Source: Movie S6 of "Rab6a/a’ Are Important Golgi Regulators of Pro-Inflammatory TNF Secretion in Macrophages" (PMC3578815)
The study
The authors ask what the Golgi-associated GTPases Rab6a and Rab6a' do in RAW 264.7 mouse macrophages, in particular in the trafficking of the cytokine TNF after activation with lipopolysaccharide (LPS). They use mutants, depletion, electron microscopy and live imaging.

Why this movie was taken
It is one of a set of live recordings of the Golgi and its tubular or vesicular carriers, with and without LPS. Cells here co-express Rab6a(T27N)-GFP (green), a GDP-bound, inactive, dominant negative Rab6a, and p230(GRIP)-mCherry (red), the membrane-binding domain of a golgin of the trans-Golgi network (TGN) and of carriers arising from it. They were given LPS for 2 h before recording. Right panel: merge of both colours. Left panel: one channel in inverted grey (dark is bright), apparently p230-mCherry, but unlabelled. Widefield deconvolution microscope, 37°C. The caption says 5 min at 0.5 s intervals; the file has 301 frames, so the true interval per frame is uncertain. No clock or scale bar.

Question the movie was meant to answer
How do p230-labelled Golgi membranes and any carriers behave over time in LPS-activated macrophages expressing inactive Rab6a?

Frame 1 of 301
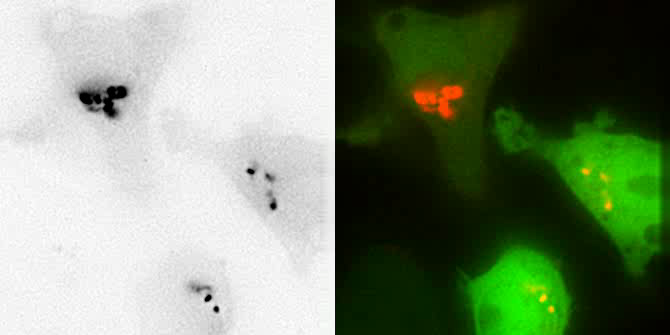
These LPS-activated macrophages are making TNF, a transmembrane cargo that leaves the trans-Golgi network (TGN) in tubular and vesicular carriers. Golgins help organise this exit: p230's GRIP domain docks on TGN membranes by binding the small GTPase Arl1, so p230(GRIP)-mCherry marks the TGN and carriers budding from it. Rab6 normally cycles between GDP- and GTP-bound forms, and on Golgi membranes its GTP form recruits motors, tethers and other effectors. The T27N mutant stays GDP-bound and probably blocks activation of endogenous Rab6 by occupying its exchange factors. The movie asks whether p230 membranes still hold together and send out carriers under that block.

Rab6a(T27N)-GFP is spread through the cytoplasm with no evident Golgi enrichment, as expected of an inactive Rab. The GRIP domain still finds membrane, so its docking does not seem to need Rab6 activity. The cell with weak GFP has a large cluster of rounded, swollen-looking p230 elements, whereas the two bright cells have only a few separate puncta, one set trailing a short, faint strand. Stronger inhibition may have reduced or dispersed the TGN, but differing GRIP expression, which can itself distort the TGN, could also explain this. No long tubules are evident, though one frame cannot show whether carriers are leaving.

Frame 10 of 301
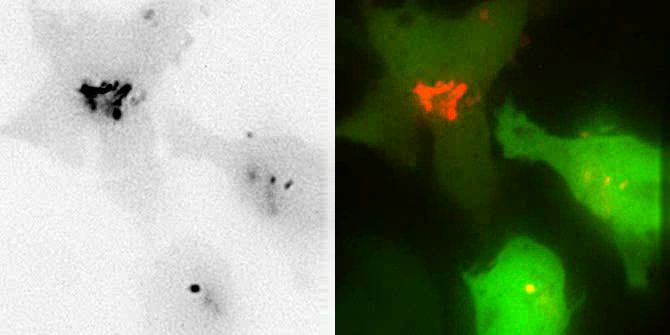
The p230 membranes hold their places through most of this interval, with no element splitting, fusing or leaving for the cell edge, so the TGN remnants look stable over seconds despite the Rab6 block. They then appear to rearrange in all three cells at once while the cell margins sharpen. Separate cells would not remodel their Golgi in synchrony, so this is almost certainly a focus shift to another level of the same cells.

The new level corrects my "swollen" reading: the weak-GFP cell's TGN is a compact network of short, rod-like and branching elements, partly rounded by defocus earlier. Puncta counts in the bright cells also depend on focal level, which weakens my suggestion that their TGN is reduced. Faint p230 spots now seen near the margins could be carriers, but none was followed from the TGN.

The neighbouring bright cell keeps a ruffled protrusion containing round, GFP-excluding vacuoles, probably macropinosomes, so its surface appears active.

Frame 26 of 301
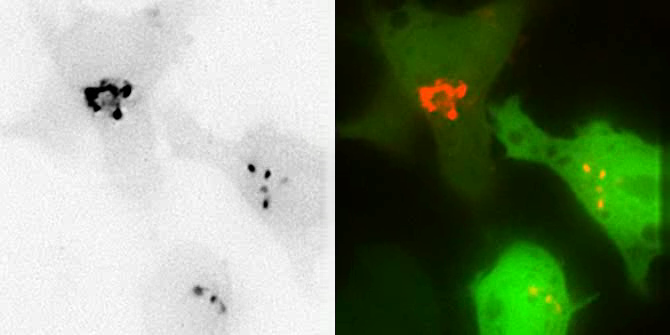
The TGN in the lower bright cell can still extend membrane under strong Rab6a(T27N) expression. Its single large p230 element, smooth at first, puts out a thin, curved tubule toward the nearby cytoplasm. TGN tubules are usually drawn out along microtubules by motors, so the inactive Rab6 has probably not abolished this step. The tubule was not seen to detach. All three cells then jump to another focal level, so its disappearance cannot be read as fission or retraction.

The new level brings out separate p230 puncta in both bright cells, again without a compact network. That partly restores the idea of a dispersed TGN, though differing GRIP expression remains an alternative. The puncta then only shift slightly, and the weak-GFP cell's TGN, here an open ring, stays cohesive.

The neighbouring bright cell shows several more GFP-excluding vacuoles, mostly revealed by the focus change, and its protrusion continues to reshape gently.

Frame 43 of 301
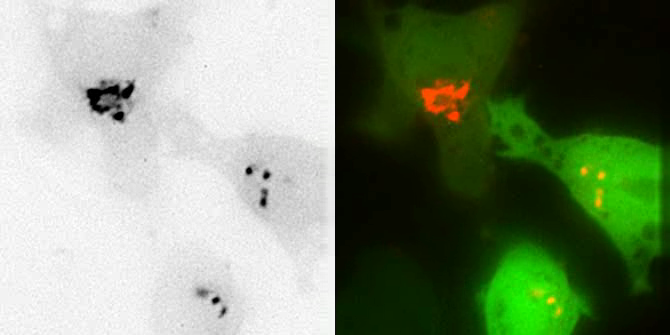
The strongly inhibited cells keep their p230 membranes as separate puncta, but these membranes are not frozen. In the neighbouring bright cell, the faint middle punctum and the brighter one beneath it draw together gradually until they touch, as the group becomes slightly more compact. Short-range motor transport, tethering or deformation of the cytoplasm could bring them together. Contact at this resolution does not show fusion, and a tubule linking them is not resolved. A faint punctum off to one side fades in place, most simply by leaving focus.

The weak-GFP cell's TGN keeps its ring-like cluster while its short projections change shape, so local remodelling continues without dispersal. No carrier can be followed out of any of the three cells.

The cell surfaces stay mobile. The neighbouring cell's upper margin smooths and bulges, while the lower cell shifts sideways, its thin spike shortening. Its puncta move the same way, so most of their displacement probably reflects whole-cell movement rather than vesicle transport.

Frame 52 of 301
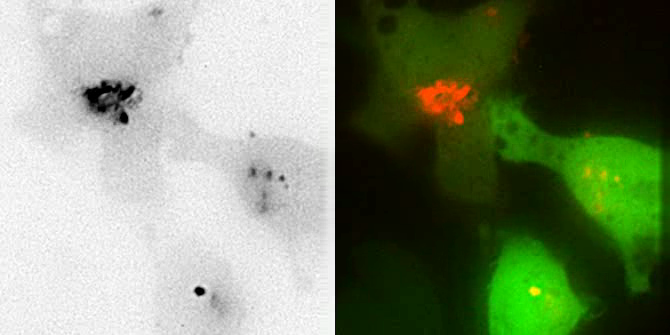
A strongly inhibited cell carries a longer TGN tubule than one focal level shows. The p230 membranes at first stay in place, and in the neighbouring bright cell the two puncta that drew together remain touching but distinguishable. All three cells then change together, most simply a focus shift. At the new level a thin, curved p230 tubule runs from that cell's lower body into the cytoplasm, reaching further than the whole touching pair. It may have been there before and only now be in focus, so its growth cannot be claimed, but it is a second sign, after the lower cell's tubule, that strong Rab6a(T27N) expression does not abolish tubules. It is not seen to detach.

In the lower bright cell, the faint end member of the three-element chain becomes one large, sharp body while the others blur, so this is not coalescence, and the "single large element" I described earlier was probably just one of several. The neighbouring cell's faded side punctum returns, supporting loss of focus.

The weak-GFP cell's TGN keeps its core and now shows fine spots and short loops around it, plus spots near the cell margin. These could be carriers, short tubules or endosomes, but their origin was not observed.

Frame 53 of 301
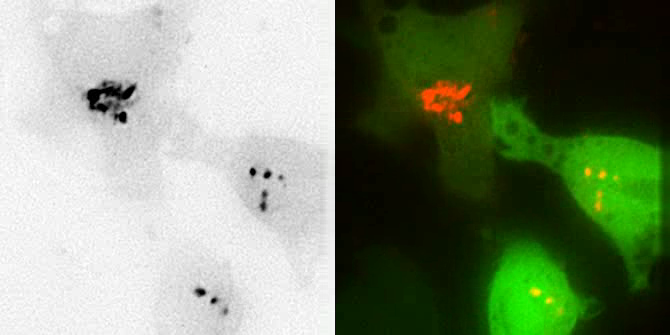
The TGN membranes did not remodel in this single-frame step. All three cells switch together back to about the earlier focal level, and the p230 elements return to nearly the same places. In the lower bright cell, the lone large body is again the end member of a chain of three separate elements, confirming that they had not coalesced. The neighbouring cell's two lower puncta are again distinct but nearly touching, so their contact persists without evident fusion. Only a faint trace of the curved tubule remains beside the lower punctum, and since the focal level changed, that is not evidence of retraction or release.

The weak-GFP cell's fine loops and spots fade while its coarse rods stay joined in a cluster, so the fine material probably lies at another depth, around a cohesive TGN core. Its loss is not evidence of carriers departing, and the fading spots near the margins have the same limit. The contrast between this cluster and the scattered puncta under stronger Rab6a(T27N) expression therefore recurs when this level returns, although other depths and differing GRIP expression still limit that comparison.

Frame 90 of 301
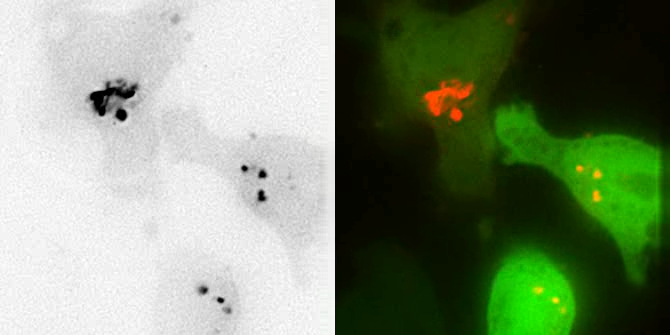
The strongly inhibited cells can still bring TGN membranes together over short distances. In the neighbouring bright cell, the lower p230 pair closes up stepwise, from two puncta to an L-shaped body and then one compact body. This goes beyond the persistent contact I described, and could be tethering followed by fusion, but two elements overlapping in depth would look the same. The puncta above stay separate and even spread slightly, so this is not a general reassembly of the TGN. The faint side punctum stretches and then fades, through defocus or loss of membrane, without being seen to travel away.

The weak-GFP cell's TGN stays cohesive as its rods look more joined and one element rounds up beside them, partly perhaps from a small focus change. No carrier can be followed outward.

The surfaces keep remodelling: the lower cell's side spike disappears, probably by retraction, and the neighbour's protrusion becomes a rounder lobe. Its vacuoles fade, so shrinkage and defocus are both possible.

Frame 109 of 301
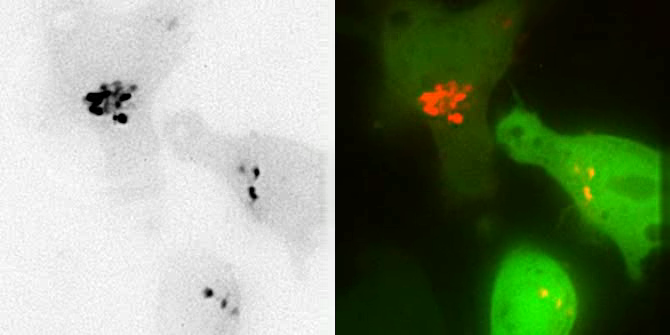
The p230 membranes in the strongly inhibited neighbouring cell remain deformable but do not settle into one TGN body. The lower body lengthens into two stacked lobes, bends into an L shape, then straightens into a bilobed rod, so my "one compact body" was probably two tethered or overlapping elements rather than a completed fusion. The upper side punctum fades gradually in place, most simply by defocus. No element splits away or travels out as a carrier.

The weak-GFP cell's TGN stays in one cluster while its joined rods resolve into more rounded pieces and the separate round element becomes bilobed. Slight focal drift could contribute, so this is not evidence of fragmentation.

The neighbour's surface is more active: its lobe sends up a thin, filopodium-like spike that lengthens over the interval, probably by actin polymerisation, and a faint fringe appears along its lower margin. Round vacuoles in the lobe become distinct again, making defocus the likelier cause of their earlier fading. Actin-driven surface remodelling evidently continues despite inactive Rab6.

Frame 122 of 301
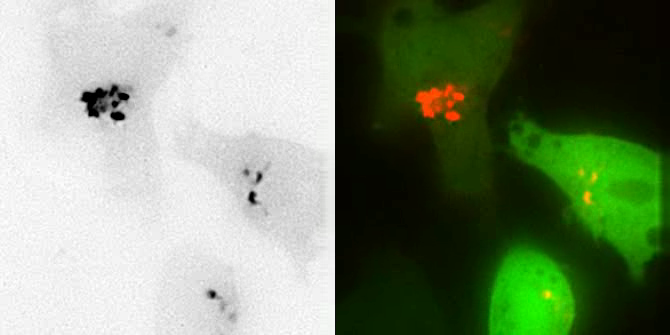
The neighbouring strongly inhibited cell is pulling its lobe back. The lobe narrows and its tip moves toward the cell body, while the filopodium-like spike fades and breaks up. Large GFP-excluding vacuoles, probably macropinosomes, now fill much of the lobe and leave only a thin rim of cytoplasm. Actomyosin contraction could drive the withdrawal. Vacuoles also become clearer in the lower cell, so gradual focal drift probably contributes, and vacuole growth cannot be assumed.

This cell's p230 elements stay separate. The upper side punctum sharpens in place and then weakens, supporting defocus as the reason for its earlier fading. The lower body becomes hooked, and by the end faint, thin strands project from it and from the brighter upper punctum. These may be short TGN tubules, as in the lower cell earlier, but neither is seen to detach.

The lower cell's outer puncta dim in place, and the weak-GFP cell's TGN stays clustered as its rods become better resolved. No carrier can be followed outward.

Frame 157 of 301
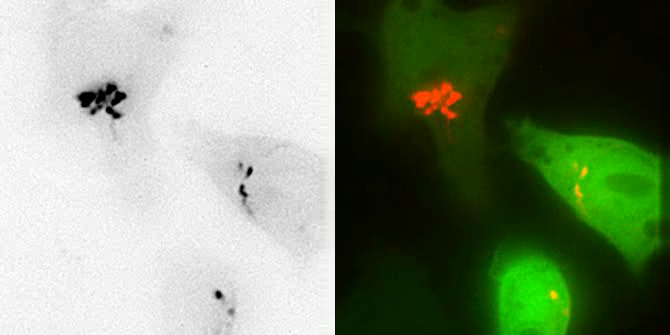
The TGN is drawing out tubules in both a weakly and a strongly inhibited cell, and in the strongly inhibited one a tubule may have come free. In the neighbouring bright cell, the lower body shoots a thin p230 tubule across the cytoplasm within about four frames, to several times the body's length, then pulls it back to a nub within a few more. Focus is steady, so this is real extension and recoil, probably motor pulling that then fails. The upper punctum meanwhile sends a straight tubule to the upper cell margin. About five frames after that link fades, a separate curved tubule lies along the margin where it had reached, and it persists to the end of the interval. It has no matching fold in the Rab6a(T27N)-GFP signal, so it is a p230 membrane rather than a surface fold. Detachment is the simplest reading, but the break itself was not resolved.

In the weak-GFP cell, a tubule emerges from a rod at the cluster's edge into the tail, lengthens by about half, forms a small knob at its tip, then shortens and looks beaded while still attached. A released carrier is not seen there.

The bright cell's lower body later trails a faint tapering strand along the margin. Its lower fringe smooths, while the lower cell raises a thin ruffle, so actin-driven remodelling shifts between sites.

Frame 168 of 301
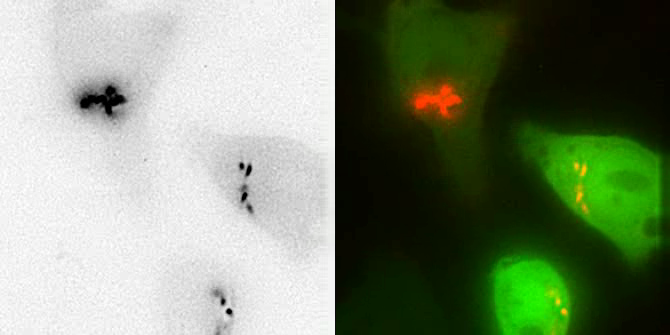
The weak-GFP cell's TGN tubule does not mature into a visible carrier. It fades to a faint, short strand at the cluster's edge. Focus drifts steadily through this interval, softening the whole cluster, so defocus may account for much of the loss, with retraction or breakage still possible. The small spot just beyond the cluster is a fixed camera point, not a piece of membrane, and nothing is seen moving down the tail.

In the neighbouring bright cell, the free tubule by the upper margin stays separate from the puncta and slowly becomes fainter and shorter, so it neither rejoins the TGN nor visibly reaches the surface.

All three cells then switch together to another focal level, so the weak cell's more compact, cross-like cluster is not TGN condensation. In the bright cell, this level shows a distinct p230 punctum where the tapering strand lay. That weakens my reading of the strand as a tubule, since it may have been a small element partly out of focus, although a linking tubule remains possible.

The lower cell's outer puncta sharpen before the switch and then dominate as its large body blurs, so these cells hold several separate TGN elements at different depths. Its ruffle fades only with the switch, so retraction cannot be inferred.

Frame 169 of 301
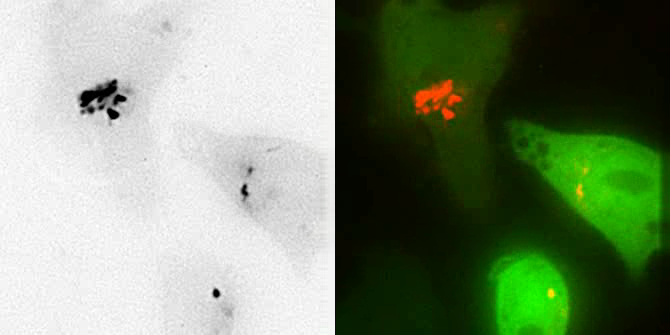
The TGN did not reorganise in this single-frame step. All three cells return together to the earlier focal level, and their p230 membranes reappear in nearly the same places. The weak-GFP cell's cross-like cluster is again a thick bar with separate rounded pieces beneath it, so the TGN is a layered but cohesive structure. A short, faint stub still points from its lowest piece toward the tail, probably what remains of the earlier tubule, with no free carrier beyond it.

In the neighbouring bright cell, the lower body is again hooked, with a faint strand directed toward where the deeper or shallower punctum lay. A tubule linking the two and simple blur of that punctum both remain possible.

The lower cell's large body again dominates as its outer puncta blur, and its thin marginal ruffle is still there, confirming that it had not retracted. The neighbour's lobe likewise keeps its cluster of probable macropinosomes.

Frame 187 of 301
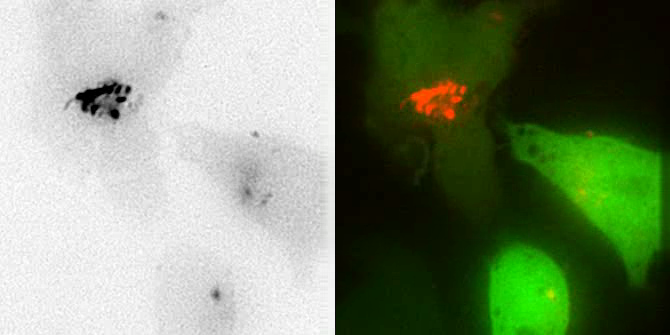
The weak-GFP cell's TGN is extending another tubule, this time from the edge of the cluster facing away from the bright neighbour. A pointed p230 projection appears about midway through the interval and persists while focus is fairly steady, so its emergence is probably real. It then shows as a longer, curved tubule, but this coincides with a focus switch in all three cells, so the extra length may simply be newly in focus. Motor pulling along a microtubule is likely. The tubule stays attached, and no carrier is seen leaving.

In the neighbouring bright cell, the free tubule by the upper margin shrinks to a short rod and then fades. A short p230 rod beside the lower body flashes into view during a brief focal shift early on. When the main switch comes, the two larger bodies blur, the nucleus fades, and small elements reappear at about that place, so they probably persist at another depth rather than having just budded. The spot at the upper margin has appeared at this same place whenever this level was in focus, so it is a long-lived cortical or surface structure rather than an arriving carrier.

The lower cell's ruffle shrinks gradually before the switch, so it probably does retract or fold back this time.

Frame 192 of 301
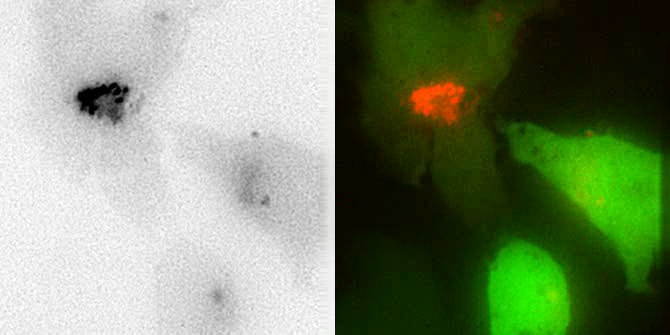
The weak-GFP cell's TGN tubule is extending and then quickly disappearing from view. At a nearly steady focal level it straightens and reaches further from the cluster in one frame, as if pulled taut from its tip, so its growth is not just a focus effect. Motor pulling along a microtubule probably explains this, despite the inactive Rab6. The tubule then thins and shortens to a faint piece beside the cluster before vanishing. Loss of pulling force with recoil, or fission, would fit. However, the cluster's lower elements blur over the same frames, so defocus may account for much of the loss, and no carrier is seen moving away.

The neighbouring bright cell's lower p230 body dims with this focal drift, while the small elements beside it persist as separate spots. Its upper-margin spot stays in place, giving no sign of carrier transport. The lower cell's punctum blurs too, so neither strongly inhibited cell shows clear TGN remodelling here.

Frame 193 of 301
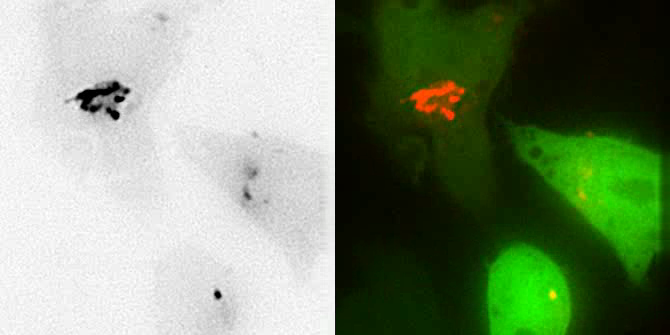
The weak-GFP cell's TGN still has a tubule at the edge facing away from the bright neighbour. All three cells return together to the earlier focal level in this single-frame step, and a thin p230 strand reappears there, attached to the thick bar and ending in a faint, slightly wider tip. Loss of focus therefore probably explains much of the disappearance I described, which weakens the case for fission, although partial retraction or rapid regrowth remains possible. The wider tip could be where a motor pulls or where a carrier is forming, but no carrier has detached.

The TGN's coarse lower pieces sharpen beneath the bar, again showing a layered, cohesive structure. In the neighbouring bright cell, the two main p230 bodies return as separate elements and the small side spot weakens, while the lower cell keeps one compact punctum. The neighbour's tapered lobe retains its probable macropinosomes, so those compartments persist through the focal change.

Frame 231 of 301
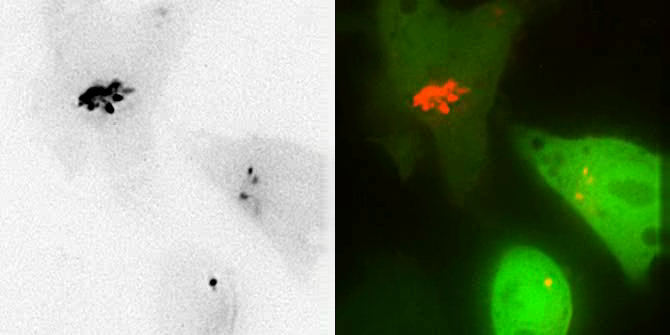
A strongly inhibited cell is now moving p230 membrane within its cytoplasm. In the lower bright cell, the compact punctum shifts in steps toward the upper margin while that margin draws slightly back, so whole-cell drift does not explain it. For about ten frames a thin strand stretches between this punctum and the blurred p230 membrane left behind it, then thins and is lost. The elements were therefore probably joined by a tubule that was being drawn out, so the scattered puncta of these cells need not be fully disconnected. Motor transport of one element could stretch such a link; whether it broke or left focus is not resolved.

The weak-GFP cell's tubule does not leave as a carrier. It bends back so that it appears to bridge two elements at the cluster's edge as a small loop, then shortens to stubs and does not return. Later a blunter p230 projection lengthens on the cluster's opposite edge, facing the bright neighbour, and stays attached. The TGN thus seems to switch extension sites.

The neighbour's upper body resolves into two elements, but flickering focus makes fission uncertain. A round GFP-excluding vacuole beyond its nucleus gradually darkens and enlarges, through swelling or entry into focus. The weak-GFP cell also fills out a thin flap beside its tail, probably an actin-driven protrusion.

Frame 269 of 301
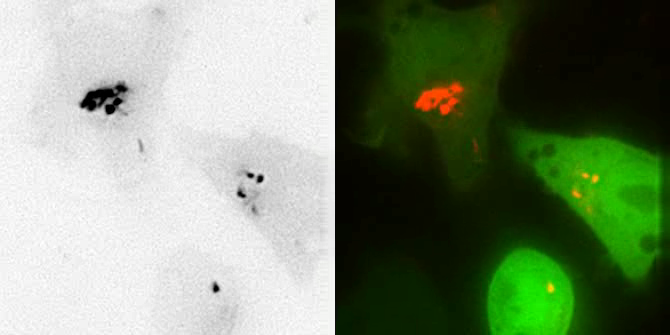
The weak-GFP cell's TGN now appears to release a p230 carrier, the first clear one from this cell, despite inactive Rab6a. A short tubule runs rapidly outward into the tail over about four frames, covering more than its own length, with a faint strand trailing back toward the cluster's edge. The strand then fades and the tubule is left free. Extension, stretching and fission of a TGN tubule fit this best, although the strand's join to the cluster and the moment of pinching are not resolved. Near the margin facing the bright neighbour the carrier swings more upright, reverses, and moves stepwise back toward the TGN, as if minus-end transport had taken over. A hooked strand later projects from the cluster toward the tail.

The lower bright cell also shows carrier-like spots: one approaches its large punctum and sits beside it, then two are visible, one lies farther out, and they fade. They could be small carriers docking and leaving, or elements crossing focus. The punctum drifts partly back from the margin, so its earlier shift was not sustained.

In the neighbouring bright cell, faint strands briefly connect the puncta; the upper two end side by side and the lower body lengthens, but they do not coalesce. The weak-GFP cell's flap and tail tip draw back.

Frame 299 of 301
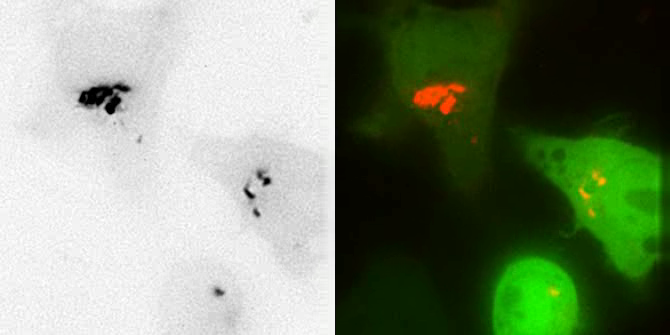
The weak-GFP cell's TGN releases a carrier that can be followed from its source. On the side away from the tail, a straight p230 tubule grows from the cluster's edge over about three frames, its base then parts from the cluster, and a frame or two later a short, bright free tubule is running on toward the far end of the cell while a faint stub remains behind. It is lost from view after one more frame, so arrival at the surface was not seen. The stub left beside the cluster fits fission of the tubule rather than simple recoil, and the shorter, brighter tubule suggests that membrane gathers as it moves. Rapid motor-driven extension followed by scission therefore still occurs with Rab6a(T27N) expressed, at least at this low level. The cluster itself barely changes.

The free carrier in the tail shortens to a spot, stretches again briefly, and stays at nearly one place without reaching the TGN. Its inward run therefore stalled, although turning end-on or defocus could explain the shortening.

The neighbouring bright cell's lower body elongates into a curved rod, and its p230 elements remain separate or merely touching. This cell also raises thin ruffles on its upper margin and a curling protrusion opposite, probably actin-driven. The lower cell's punctum briefly extends a short side strand, then blurs.

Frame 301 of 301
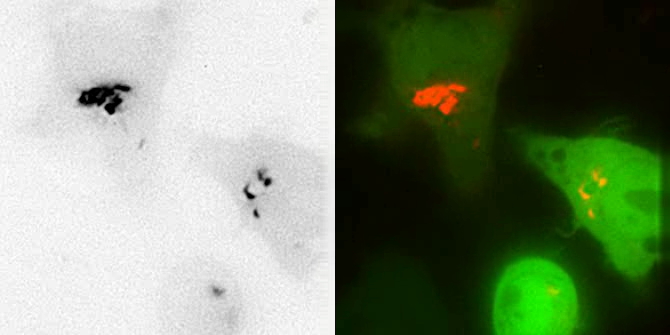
The free p230 carrier in the weak-GFP cell's tail is still intact. It stretches from a spot into a short rod and edges slightly away from the TGN. Opposing motors on a microtubule would explain stalling and reversal, although tumbling through focus could also change its shape. A faint strand points from the cluster toward the tail, but does not visibly reach the carrier, and the cluster itself is unchanged.

In the neighbouring bright cell, the lower body bends further into a hook, while its p230 elements stay separate or barely touching. The lower cell's punctum blurs, most simply by defocus.

Over the whole movie, TGN membranes with inactive Rab6a expressed remain mobile, extend tubules and let some go: in the weak-GFP cell one carrier was followed from the cluster and the tail carrier very probably came from it, and in the neighbouring bright cell a free tubule appeared where an attached one had reached. Other tubules recoiled. The scattered TGN in the bright cells may reflect stronger inhibition, but three cells without a matched control cannot show that, nor whether carrier output or TNF delivery is altered.

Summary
In LPS-activated macrophages, TNF leaves the TGN in tubular and vesicular carriers. GRIP domains dock on TGN membranes through Arl1, and active Rab6 recruits motors and tethers. Here Rab6a(T27N) stays diffuse in the cytoplasm, as expected of an inactive Rab, while p230(GRIP) still finds membranes. The weakly expressing cell keeps a cohesive, layered TGN cluster throughout. The two strongly expressing cells keep separate puncta that shift, bend, touch and at times are joined by thin strands, without assembling into one body.

All three cells make tubules: the lower bright cell (frames 11–16), the neighbouring bright cell (50–52, 118–136, and a fast extension and recoil at 121–131) and the weak cell (125–157 into the tail, 178–209 from the opposite edge). Some come free. A separate tubule lies by the neighbouring cell's upper margin from 140 until about 173. In the weak cell, a carrier runs outward into the tail at 252–256 with a strand trailing toward the TGN, then reverses, stalls and edges outward; a second extends, parts from the cluster and runs off at 281–287. Cell surfaces ruffle and retract throughout. Abrupt changes shared by all cells are focus shifts. Frame 301 falls at 2.5 min if frames are 0.5 s apart, or about 5 min if the file spans the captioned duration.

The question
This movie answers it partly. With inactive Rab6a expressed, p230 membranes remain mobile, extend tubules and release at least some carriers. One release is followed from the cluster in the weak cell (281–287), one is very probable (252–256), and one in a strongly inhibited cell is inferred from an attached tubule followed by a free one (118–166). Other tubules shorten, recoil or leave focus. Tubule formation and fission are therefore not abolished in the weak cell, and tubules also form in both bright ones. The set's recording of wild-type Rab6a after LPS (Movie S4) likewise shows a TGN cluster with long attached tubules and a free one, but it is a single unmatched cell. Whether carrier output, speed or TNF delivery changes cannot be judged without matched controls, a TNF label and steady focus.

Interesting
1. The TGN is scattered in both cells with bright Rab6a(T27N)-GFP and compact in the dim one. This could be dose-dependent loss of Golgi cohesion, but the dim cell also has far more p230 signal, and a brightly expressing T27N cell in Movie S5 keeps a large p230 cluster. Confidence is low. Test by scoring many cells in z-stacks for both expression levels, with GFP-only controls and an endogenous TGN marker.

2. Tubules have mixed fates: some recoil or fade, others are released. In HeLa cells, blocking the Rab6 effectors myosin II or KIF20A leaves long Golgi-connected tubules and fewer Rab6 vesicles (PMC5665954), so scission here may be inefficient rather than lost. Extension and one release are fairly certain; a fission defect is a guess, since Movie S4 also shows attached tubules. Test by scoring the fate of each tubule with fast volumetric imaging in wild-type and T27N cells, with myosin II or kinesin inhibition.

3. The neighbouring cell's lobe keeps GFP-excluding vacuoles, probably macropinosomes, while narrowing and ruffling (frames 53–301). LPS-driven fluid uptake may tolerate Rab6 inhibition. The vacuoles are clear, but their identity is only probable. Test with fluorescent dextran uptake and controls without LPS or T27N.

